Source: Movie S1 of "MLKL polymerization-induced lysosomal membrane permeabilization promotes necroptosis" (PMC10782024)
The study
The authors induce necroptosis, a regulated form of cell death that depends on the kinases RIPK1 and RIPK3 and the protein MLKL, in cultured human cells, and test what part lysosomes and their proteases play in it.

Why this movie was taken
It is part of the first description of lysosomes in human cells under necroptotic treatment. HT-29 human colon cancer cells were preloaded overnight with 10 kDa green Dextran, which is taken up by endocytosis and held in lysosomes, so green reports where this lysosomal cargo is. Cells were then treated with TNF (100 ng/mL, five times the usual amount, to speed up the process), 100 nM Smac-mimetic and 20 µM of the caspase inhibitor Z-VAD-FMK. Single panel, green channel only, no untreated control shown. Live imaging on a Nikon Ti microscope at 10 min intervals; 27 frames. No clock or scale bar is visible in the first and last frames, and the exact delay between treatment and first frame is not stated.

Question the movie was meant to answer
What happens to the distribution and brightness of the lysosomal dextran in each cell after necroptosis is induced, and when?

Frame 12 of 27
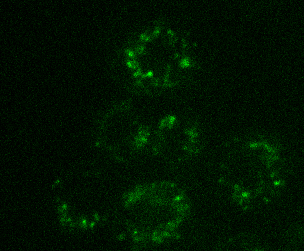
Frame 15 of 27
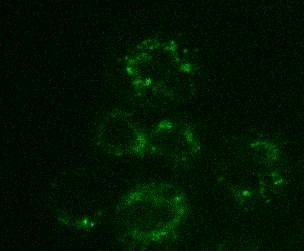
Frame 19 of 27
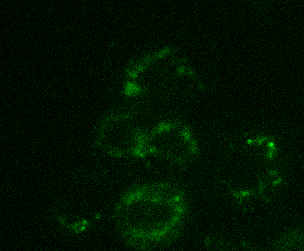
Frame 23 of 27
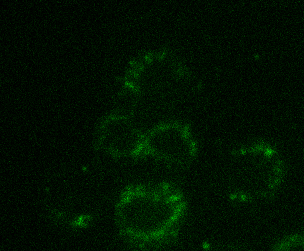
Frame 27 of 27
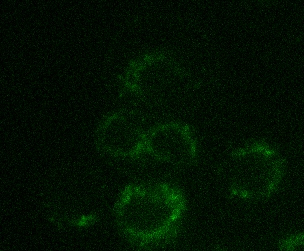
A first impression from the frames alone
Dispersed dextran stays graded around, and largely outside, a dark centre for about 150 minutes. Seen: after the puncta are lost, the band is brightest against the dark oval. It fades outward into a dimmer skirt, clearest along the lower side in frames 17-23, and the centre never reaches the band's level. Established: free 10 kDa dextran should equilibrate through cytosol and nucleus far faster than this. Inference: the material may not be freely cytosolic. It could be in many tiny lysosomal fragments, in another perinuclear membrane compartment, bound to cytoplasmic structures, or only partly released. Alternatives are that the hole is a vacuole rather than a nucleus, that nuclear pore transport has changed, or that a rounded cell is thickest next to the nucleus and is blurred. This bears directly on whether puncta loss can be scored as full lysosomal permeabilisation.

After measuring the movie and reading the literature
Dispersed lysosome dye stays outside a dark centre
In one of six cells under necroptosis treatment, the green sugar tracer from fading lysosome spots forms a hazy ring around a dark centre that gains no measurable dye for 150 minutes, so the fading of spots alone does not prove that the tracer moves freely through the cell.

What would decide this question is missing from the data: there is no DNA dye, z-stack, FRAP or positive control for release. What can be said is what one cell shows.

Lysosomes in colon cancer cells were filled with a small green dextran and necroptosis was induced. The authors read the loss of bright spots as leakage into the cytosol. Free dextran of 10 kDa should also reach the nucleus: after endosomal release in HeLa cells it was equally bright in both compartments, and in permeabilised cells it settles near half the outside level.

In 1 of 6 cells, the lower central one, puncta fade over frames 1-10, and a hazy ring around a dark oval appears between frames 10 and 12 and lasts to frame 27. Over those 150 minutes the core gains nothing (slope 0.03 +/- 0.05 grey levels per frame) while the band rises from 49 to 57. The core-to-band ratio falls to 0.31, or 0.16 with local background. The outward skirt is real but uneven, and the thickness of a rounded cell could produce it.

Several measurements limit this. The core is not black, and its 0.31 is only modestly below the published ceiling of about 0.5. By a cruder metric the hole is no darker than in punctate cells, and two neighbouring rings have shallower centres (0.69-0.73). The ring also arrives while this cell and two neighbours change shape or focus. The hole is probably the nucleus, but Movie S2 shows an HT-29 cell with two clear domes, only one of which later marks as DNA.

The paper's figures carry the pattern without comment in the passages read. Fig. 1a's last still shows the ringed cell. In Fig. 6a one cell of another line has dextran throughout its cytoplasm and a black nucleus from 90 to 180 minutes. The authors infer nuclear leakage in necroptosis, which would predict entry.

I favour incomplete release or confinement in unresolved vesicles (about 40%) over cytosolic dextran kept out of the nucleus (30%), a vacuole (15%), or optics (15%). Fig. 6a pulls toward the second. The 30-50% brightness rise as puncta vanish fits escape from acid, but also neutralisation or refocusing.

The finding does not overturn lysosomal permeabilisation, which fractionation supports separately. It shows that, for this cell, loss of puncta should not be scored as complete, free release.

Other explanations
1) Dextran is cytosolic but kept out of the nucleus (bound, aggregated, larger effective size, or restricted pores), about 30%; restricted pores alone about 10%. For: uniform cytoplasm and black nucleus at 90'-180' in Fig. 6a; signal rise. Against: 10 kDa literature; the authors infer nuclear membrane leakage, which predicts entry.
2) The hole is a vacuole or clear dome, about 15%. For: in Movie S2 one HT-29 cell has two lysosome-free domes and only the lower is later where Sytox-positive DNA appears; HeLa cells in S3 have several dark compartments. Against: single, central, ringed nearly all round.
3) Rounding, thickness or focus produces the ring from blurred intact lysosomes, about 15%. For: similarity dips at frames 10-12 in three cells; thickness could give the skirt. Against: sharp puncta remain in neighbours in the same frames; ring stable for 150 min.
4) Saturation, repeated frames, bleaching: rejected as causes.

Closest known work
Nearest: PMC11656837 (opened at passages). Same: 10 kDa dextran preloaded overnight, question of endosomal release, nuclear signal as the test of free dextran. Differs: peptide-driven release in HeLa, endpoint images, and dextran uniform in nucleus and cytosol. PMC11020410 (opened at passages): 10 kDa dextran saturates at about 0.5 in permeabilised HeLa nuclei, so equality is not required. PMC12867411 (opened at passages): 10 kDa dextran enters nuclei rapidly after permeabilisation, with cell-line differences; HT-29 not listed. PMC10782024 (source): same event read as cytosolic diffusion. PMC7224388, PMC8972055, PMC2775945 (opened by keyword): no matching comparison found. PMC13656738 (abstract only): vesicle-confined versus free material is hard to tell by imaging alone. Left as new: only that this known ambiguity applies to the dextran evidence in this necroptosis study.

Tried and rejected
Saturation, repeated frames and bleaching as causes. Fine-scale texture as proof of vesicles: persistent but confounded by fixed cell shape and one residual spot. Thresholded hole area leaked outside the hole and was discarded. Core level before frame 10 as a true baseline: weak, because puncta cross it. First shift script failed, rerun in a check. Ten title-and-abstract searches found no paper reporting dextran held out of the nucleus after necroptotic lysosome damage; full texts may contain it.

